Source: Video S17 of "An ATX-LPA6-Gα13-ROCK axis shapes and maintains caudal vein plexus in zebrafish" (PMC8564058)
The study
The authors use zebrafish embryos to ask what lysophosphatidic acid (LPA), its producing enzyme autotaxin (ATX) and its receptor LPA6 do in the vessels of the tail, especially the caudal vein plexus (CVP).

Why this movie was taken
It tests an injected stable LPA6 agonist, OMPT, in a lpar6a+/-/lpar6b+/- embryo, the comparison for double knockouts. The embryo was put in the ATX inhibitor ONO-8430506 at 25 hpf, then injected near the heart at 36 hpf with 1 mM OMPT plus 0.2% Evans blue. Single panel, confocal, apparently a side view of the tail. Grey is presumably fli1:EGFP (endothelial cells); red is presumably Evans blue, which tracks the injected solution. From dorsal to ventral the paper lists intersegmental vessels, caudal aorta and CVP. The caption says 5 min, every 10 s (methods: 5 or 20 s). No clock or scale bar is visible in the frames supplied.

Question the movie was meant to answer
Where does the injected solution go, and do the size and shape of the tail vessels change or stay the same afterwards?

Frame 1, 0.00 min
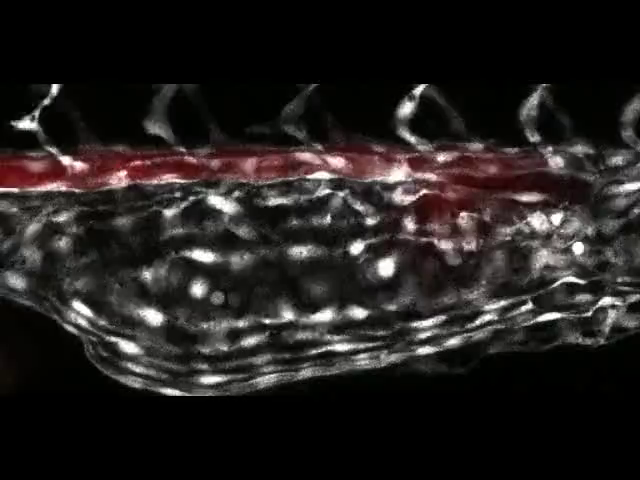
The tail circulation of this embryo is a loop: the heart drives blood tailward through the caudal aorta, which turns ventrally near its end and returns blood headward through the CVP. The CVP normally sprouts from the caudal vein after about 25 hpf and forms a honeycomb of interconnected venous channels. ATX makes LPA from lysophosphatidylcholine; in other systems LPA6 signals through G12/13 and Rho, which can alter endothelial contractility and junctions. Here ATX has been inhibited throughout plexus formation, and OMPT bypasses the missing enzyme by activating LPA receptors directly. One intact copy of each lpar6 gene should leave the endothelium able to respond.

Evans blue already fills the caudal aorta, strongest upstream, and is passing through the turn into the caudal end of the plexus, so the heart is pumping and the first dye is entering the venous side. Most of the CVP still lacks dye. Its endothelial cells surround broad dark spaces, with long, thin strands stacked along the ventral margin, rather than a regular mesh; this fits a plexus enlarged and poorly partitioned after ATX inhibition, though no untreated embryo is shown. Rounded fli1-positive cells within the spaces may be blood-lineage or detached endothelial cells. This is effectively the pre-response baseline for the plexus.

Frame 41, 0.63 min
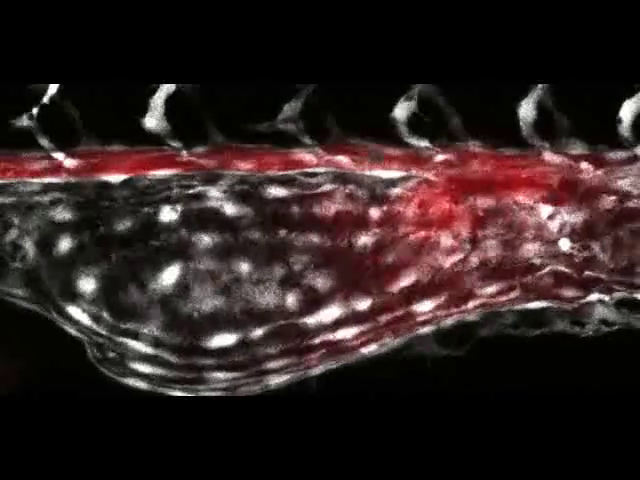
The agonist-bearing solution is moving from artery to vein, and the vessels narrow in the same order. The aorta responds first: its dyed lumen loses roughly a quarter of its width, mostly within about 0.3 min, as its floor rises while the intersegmental vessel roots stay put. Evans blue meanwhile intensifies at the aortic turn, then spreads headward through the CVP and along its ventral channels over about half a minute, while the rostral plexus remains nearly dye-free. This gradual filling suggests slow flow through the enlarged bed.

From about 0.4 min the ventral endothelial margin of the dyed caudal plexus draws dorsally, increasingly toward the end of the interval, and its round cells shift headward past the stationary intersegmental vessel above them. The undyed rostral bulge keeps its visible outline, although its deepest edge touches the limit of the imaged field. Shortening within seconds, starting where solution arrived, fits receptor-driven Rho–actomyosin contraction rather than growth or remodelling; a change in filling pressure remains possible. Hazy fli1 signal in the central spaces may be vessel wall shifting into the optical section.

Several rounded fli1-positive cells held position through successive images, so they are probably attached or trapped rather than freely circulating.

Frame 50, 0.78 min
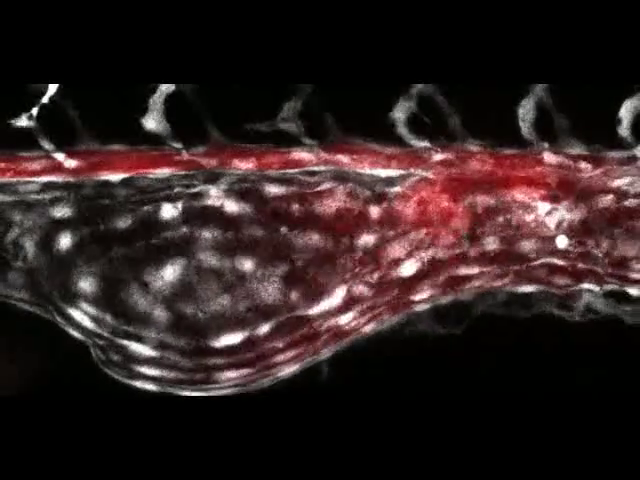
The plexus is tightening further where the agonist arrived first. The ventral endothelial margin of the dyed caudal CVP rises again, so its layered strands crowd together and the channels between them narrow. The rostral bulge stays almost as deep as before, leaving a steeper shoulder between the two regions. The intersegmental vessels and the aortic roof hold position, which argues against drift of the whole tail. Local endothelial contraction through Rho and actomyosin remains the likely cause, but local emptying could contribute, and nothing here reports Rho or LPA6 activity.

One fli1-positive cell near the shoulder moves dorsally with the strands and changes from a spindle to a compact oval, as expected if the wall around it shortens, though tilting could look similar.

Evans blue has moved farther headward along the ventral channels and tints the rostral spaces faintly. The bulge is therefore now receiving dilute solution, and its lagging shape change could reflect lower dose, later exposure or greater width.

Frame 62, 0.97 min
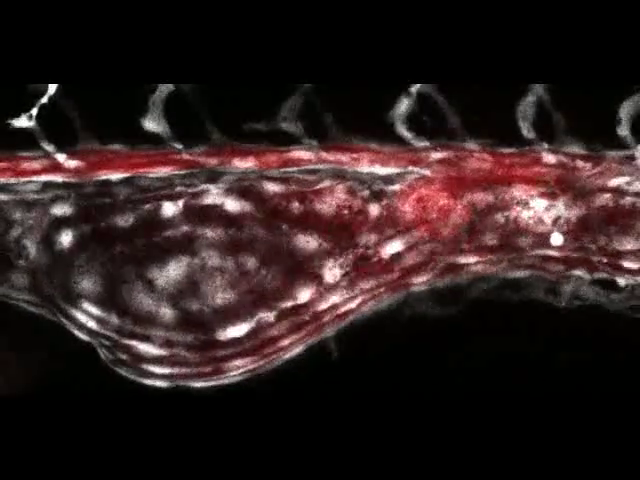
The contraction is now reaching the rostral bulge, which had lagged until Evans blue arrived. The ventral endothelial margin rises along the caudal side of the bulge and, slightly, at its deepest point, which shifts headward; the stacked channels there are squeezed closer together. The already narrowed caudal CVP shortens further, while the intersegmental vessels and aortic roof still hold position. A front moving headward behind the dye supports receptor-driven tightening, probably through Rho and actomyosin. Pull from the contracting neighbour or loss of filling pressure could also move the bulge.

At the shoulder, a long spindle-shaped endothelial profile is replaced by a rounded cell and shorter bright segments, as expected if the wall buckles or retracts, or if it leaves the optical section. The nearby cell earlier described as rounding has moved dorsally and looks elongated again, so tilting now explains it better than shortening.

Dye fades in the distal aorta, suggesting that the strongest part of the bolus has passed or that inflow has slowed.

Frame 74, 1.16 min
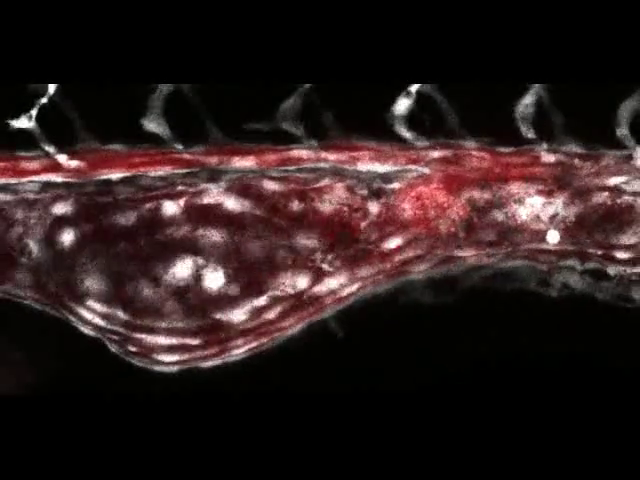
The rostral bulge is now contracting as a whole, while the caudal CVP tightens only a little more. Its ventral endothelial margin rises along both slopes and at its deepest point, most in the later part of the interval, and the stacked channels beneath it crowd together. Evans blue now faintly tints the bulge to its rostral end, so the tightening coincides with wider agonist exposure, as expected for endothelial shortening through Rho and actomyosin. The aorta and intersegmental vessels barely move, so the change remains largely venous. The dye shows the bulge is still receiving solution, but not whether outflow exceeds inflow, so partial emptying remains possible; contraction would itself expel blood.

Within the bulge, hazy fli1 signal resolves into compact round cells, probably carried into the optical section as the plexus deforms. The rounded cell at the shoulder breaks into small fragments of signal and fades, which makes movement out of the section likelier than true rounding.

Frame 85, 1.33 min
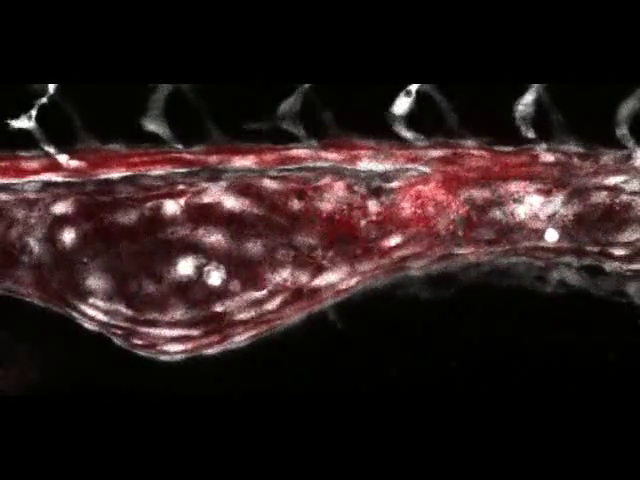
The rostral bulge contracts faster than in the previous interval, losing about another twentieth of its depth below the aorta in a shorter time, while the caudal CVP has nearly finished. The bulge's ventral endothelial margin rises along the caudal slope and at its deepest point, pressing the stacked channels together, but the rounded cells near its dorsal and rostral walls barely move. The plexus is therefore shortening toward its dorsal side rather than shifting whole. The aorta and intersegmental vessels move very little. Evans blue still fills the aorta and tints the bulge slightly more, especially rostrally, which argues against simple loss of inflow and fits building endothelial tension, probably Rho-driven; outflow remains unmeasured.

Among the central round cells, one becomes more compact and its neighbour shows a bright core within a ring, probably because the contracting plexus moves them through the optical section; injury is unproven.

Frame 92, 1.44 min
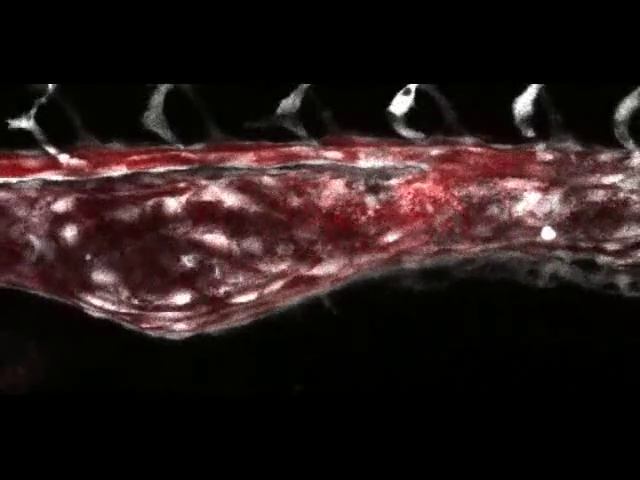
The rostral bulge keeps contracting at close to its fastest pace, losing roughly a tenth of its depth below the aorta. Its ventral endothelial margin rises along both slopes and at the deepest point, crowding the stacked channels, while the caudal CVP changes little. Cells near the dorsal wall, the aorta and the intersegmental vessels stay nearly in place, so the plexus is still drawing up toward its dorsal side. Evans blue persists in the aorta and throughout the bulge, consistent with continued agonist exposure and probably sustained Rho–actomyosin tension. Blood expelled by that tension, or outflow exceeding inflow, could both account for the lost volume.

The two central round cells dim in turn to faint partial outlines without travelling, while neighbours stay bright. Movement out of the optical section as the wall deforms is therefore likelier than bleaching or washout; lysis cannot be excluded.

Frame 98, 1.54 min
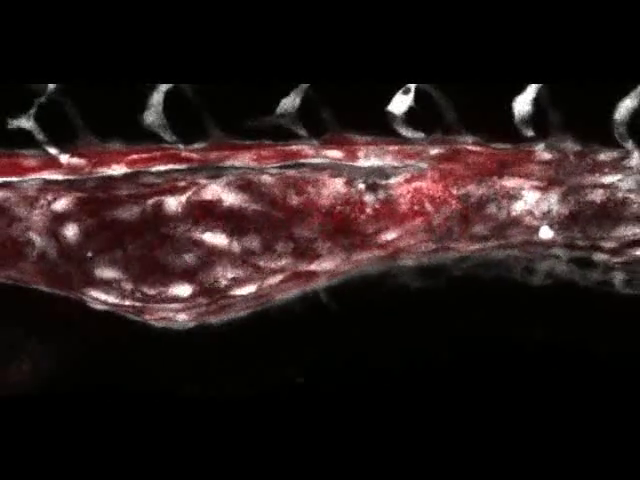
The rostral bulge is still contracting, losing another twentieth or so of its depth below the aorta. Its ventral endothelial margin rises at the deepest point and along the caudal slope, and the bright cells just inside that wall rise with it. The spindle-shaped cell in mid-plexus and the cells near the dorsal wall barely move, so shortening is taken up mainly in the ventral part of the bulge, where channels are closing. A thin process ventral to the slope also rises, suggesting that adjoining tissue is pulled along.

Evans blue stays about as bright per area in the bulge while it fades at the aortic turn and in the caudal CVP. A smaller bulge with unchanged dye brightness probably holds less dyed fluid, so fluid is likely leaving as the volume falls. This fits sustained Rho–actomyosin tension expelling blood, although passive emptying remains possible. The caudal CVP changes little in shape.

The central ring-like remnant fades to haze, and the fragments beside it merge into a blurred patch, again more like cells leaving the optical section than proven lysis.

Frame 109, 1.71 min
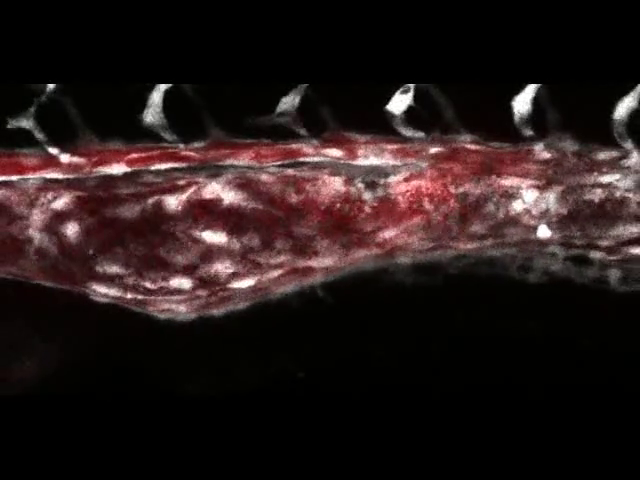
The rostral bulge is still tightening, by about another twentieth of its depth below the aorta, with no sign of relaxation. Its ventral endothelial margin rises at the deepest point and along the caudal slope, carrying the bright cells just inside it and the thin process outside it. The mid-plexus spindle-shaped cell now rises slightly too, while cells near the dorsal wall, the aorta and the intersegmental vessels stay put. Displacement therefore diminishes from ventral to dorsal, as expected if the plexus is compressed against a held dorsal side. The caudal CVP changes little but stays narrow, so its contraction is being sustained, probably by continuing Rho–actomyosin tension.

Evans blue remains in the aorta and bulge without clear intensification, so falling volume still fits active expulsion or passive emptying.

The faint central remnant gives way to broader fli1 haze, and a ventral-rostral cell looks flatter. Compression may be bringing more wall into the optical section and tilting that cell.

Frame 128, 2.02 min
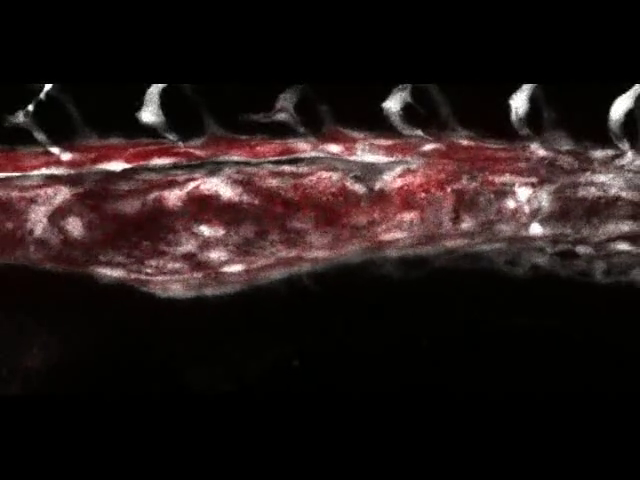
The rostral bulge is still contracting, though more slowly than before, losing roughly another eighth of its depth below the aorta over this longer interval. Its ventral endothelial margin rises along both slopes, carrying the bright cells inside it, while the mid-plexus spindle-shaped cell rises less and the rostral round cell hardly moves. The plexus therefore continues to compress toward its dorsal side, probably under sustained Rho–actomyosin tension.

The plexus is also shortening lengthwise. The bright round cell and its neighbours in the caudal plexus move headward about twice as far as the intersegmental vessels above them. This continues a slide under way since the solution first entered the caudal plexus, when the nearest intersegmental vessel hardly moved. The caudal wall is probably being drawn toward the bulge. The aorta and intersegmental vessels now also rise slightly, so a small tail movement has joined in.

Evans blue keeps weakening near the aortic turn and caudal plexus but persists upstream and in the bulge, suggesting less dye reaching the tail end or crowded walls displacing dyed lumen. Ventral cells dim into haze as the channels compact, again probably through crowding and shifts in optical section.

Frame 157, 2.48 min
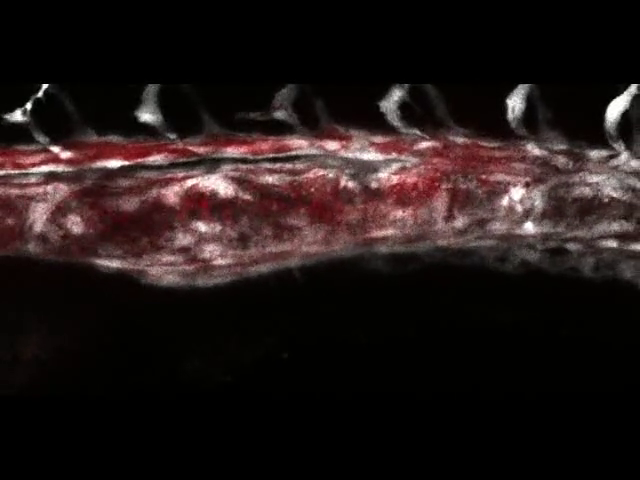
The rostral bulge is still contracting, but more slowly: its depth below the aorta falls by roughly a twentieth to a twelfth over an interval longer than the last. The ventral endothelial margin also rises at the rostral end of the visible plexus, so narrowing now extends along its length. The mid-plexus spindle-shaped cell rises less than the margin, and the aorta itself rises a little, so part of the lift is shared by the whole tail. Sustained Rho–actomyosin tension remains the likely cause, with closely packed walls perhaps beginning to resist further shortening.

Evans blue gathers into distinct patches beneath the bright dorsal cells and farther caudally, and they stay in place while the aorta remains filled. Dye is probably pooling in the remaining dorsal lumen where flow is slow, although optical-section shifts could contribute. A bright ventral cell dissolves into haze as its channels flatten.

The intersegmental vessels now shift headward more than half as far as the caudal round cell. Tail movement therefore accounts for much of the current slide, but the caudal plexus still gains on the vessels above it, as lengthwise pull would produce.

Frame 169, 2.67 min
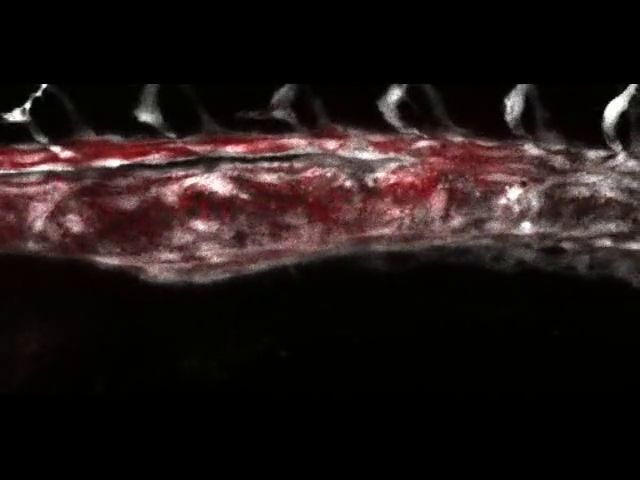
The plexus is now mostly holding its contracted shape. The ventral endothelial margin of the rostral bulge rises only about another fiftieth of its depth below the aorta, and the bright cells inside keep nearly the same arrangement. The caudal CVP stays narrow and nothing re-expands, so the response looks less like a brief twitch than sustained tension, probably Rho–actomyosin in the endothelium, approaching a balance with blood pressure and the resistance of crowded walls. A plexus that had simply emptied could also stay collapsed, and this stretch cannot separate the two.

The aorta stays filled with Evans blue, so a general loss of dyed blood does not explain the small venous volume. The dye patches beneath the dorsal cells and near the shoulder persist in place, supporting slow or stalled flow in the remaining lumen. Because Evans blue binds plasma albumin, some could instead be leaked or taken up by endothelium, so my pooling reading is only one possibility.

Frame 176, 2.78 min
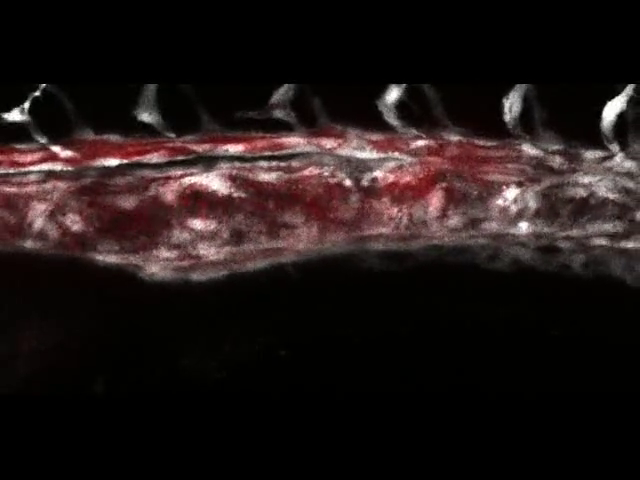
The rostral bulge is still creeping inward, but the plexus is essentially holding its contracted form. Its ventral endothelial margin rises slightly, yet the aorta rises too, so the depth between them falls by only about a hundredth, while the dorsal cells, the bright cell in mid-bulge and the flattened ventral strands keep their arrangement. The caudal CVP remains narrow and nothing refills or springs back. Endothelial tension, probably Rho-driven, therefore seems to be maintained close to its limit, although a passively collapsed bed would look similar.

The aorta stays open and filled with Evans blue, so the venous bed has lost a larger share of its depth than the artery has of its width. The dye patch at the shoulder softens slightly but neither travels nor clears, and the fine dyed streaks beneath the dorsal cells persist. This again suggests stagnant lumen or dye held at the walls rather than brisk through-flow. The caudal round cell and nearby intersegmental vessels shift headward only very slightly together, consistent with residual tail movement.

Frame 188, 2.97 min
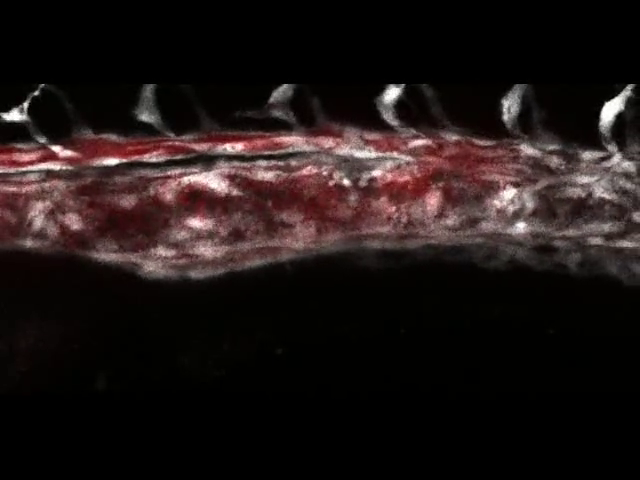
The plexus is holding its contracted state, with only a residual tightening. The ventral endothelial margin of the rostral bulge rises by roughly another fiftieth of its depth below the aorta, while the bright dorsal cells, the mid-bulge cell and the flattened ventral strands keep their arrangement. The caudal CVP stays narrow, and nothing reopens. The endothelium is probably sustaining Rho-driven tension that is nearly balanced by internal pressure and the packed walls, though a bed that had emptied and stayed collapsed would look much the same.

The dye patch at the shoulder fades a little more without moving, and the streaks beneath the dorsal cells remain, while the aorta stays open and filled. Slow dilution or exchange in nearly stagnant lumen could explain this, as could bleaching or a slight change in optical section. The fading gives no sign of progressive leakage, since no dyed halo spreads into the tissue ventral to the plexus.

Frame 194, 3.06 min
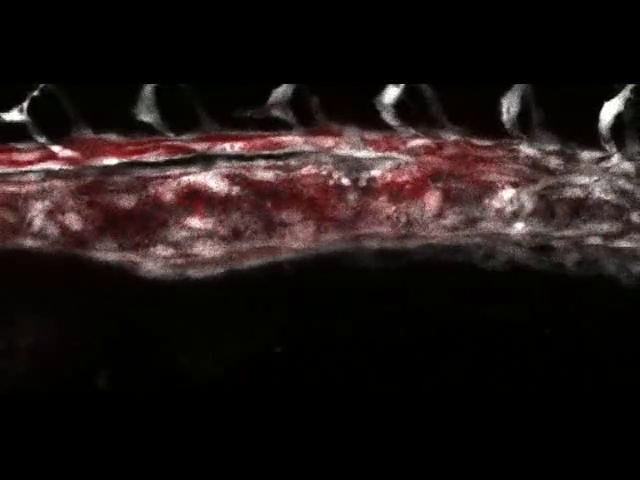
The plexus has effectively reached a plateau. The ventral endothelial margin of the rostral bulge shows no clear further rise, and the bright dorsal cells, mid-bulge cell and flattened ventral strands keep their places. The caudal CVP stays narrow and the aorta stays open and filled. No relaxation follows the halt, so the endothelium is probably still holding tension against blood pressure and its own crowded walls. A bed that had emptied and remained collapsed would also look like this.

Evans blue gives no sign of renewed flow: the bulge keeps nearly the same overall tint, the shoulder patch dulls a little in place, and no dye front moves. A short streak between the dorsal cells and the mid-bulge cell brightens slightly, but its block-like edges suggest image compression as much as a residual channel.

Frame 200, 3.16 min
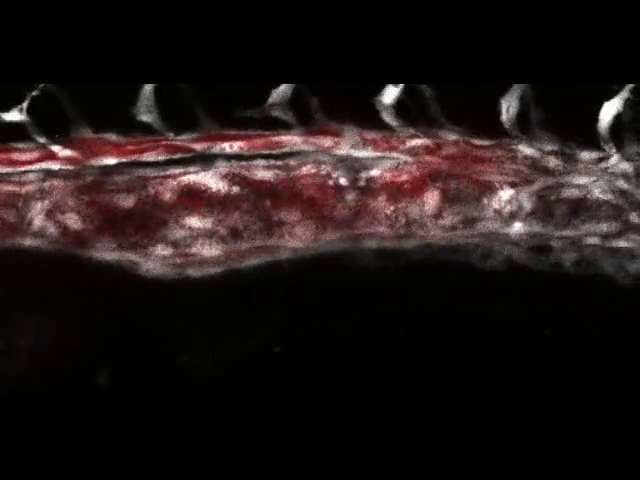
The plexus is holding its contracted plateau. The ventral endothelial margin of the rostral bulge stays within a hair of its last position, the bright dorsal cells, mid-bulge cell and flattened ventral strands keep their arrangement, and the caudal CVP remains narrow. With the aorta still open and dyed, the venous walls neither reopen nor clearly tighten, as expected if endothelial tension, probably Rho-driven, is balanced by internal pressure and crowded walls. Passive collapse without refilling is still not excluded.

Evans blue keeps almost the same overall level in the bulge. The short streak between the dorsal cells and the mid-bulge cell dims and breaks up without a dyed front leaving it, too small and block-edged a change to count as fluid exchange. There is no sign that brisk flow through the bulge has resumed.

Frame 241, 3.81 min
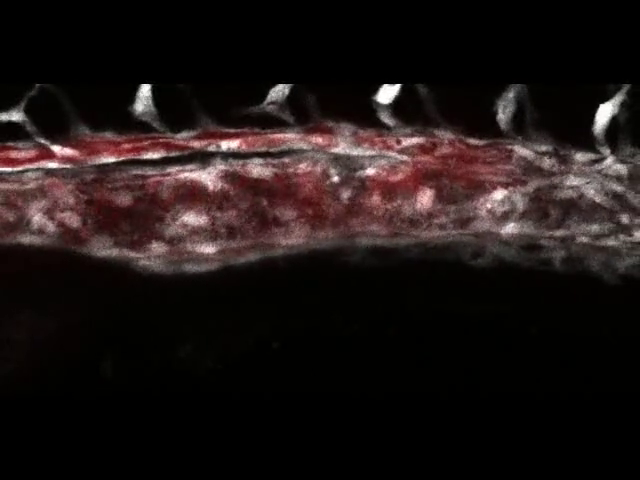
The plexus was not quite at its limit: the rostral bulge continues a slow creep inward, losing only about a fiftieth of its depth below the aorta over this longer interval. Its ventral endothelial margin rises gradually, with the ventral cells following slightly, but the aorta rises as well, so part of that movement belongs to the whole tail. The mid-bulge cell and the bright dorsal cells nearly hold position. The plateau I described was therefore a very slow phase of contraction. Such creep fits maintained endothelial tension, probably Rho-driven, gradually displacing residual fluid, though slow passive drainage could do the same.

The concentrated Evans blue beneath the dorsal cells softens early into a weaker, more even tint across the bulge. Slow mixing in the remaining lumen is plausible, but focus drift or bleaching could contribute; no dye front appears and no dyed halo forms ventrally. The aorta stays open and dyed.

Caudal plexus cells and the caudalmost intersegmental vessel move headward together, more than tissue farther rostrally, so tail bending or shortening explains this better than plexus contraction alone.

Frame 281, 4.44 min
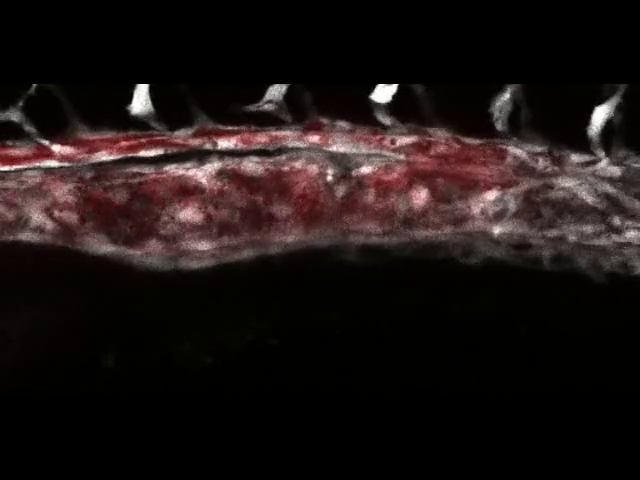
The bulge has practically stopped contracting: its depth below the aorta changes by less than a hundredth. Its ventral endothelial margin and the bright mid-bulge cell rise slightly, but the aorta rises by a similar amount, so this is mostly a small dorsal shift of the whole tail. The mid-bulge cell looks rounder and softer, and the ventral cell below it dims, probably as crowded walls shift through the optical section. Nothing refills, so endothelial tension, presumably Rho-driven, may still be holding the plexus near its limit; a drained, collapsed bed remains possible.

The clearer motion is lengthwise. Caudal tissue slides steadily headward, and a bright ventral spot beneath the caudal ring-shaped profile moves somewhat farther than the intersegmental vessels above it. That ventral bias fits slight ventral bending of the tail or lengthwise shortening of the venous wall. The caudalmost vessel also shifts ventrally, so bending explains at least part of it.

Evans blue stays in the aorta, turn and bulge, with no front advancing and no halo ventral to the plexus, so there is no sign of resumed brisk flow or gross leakage.

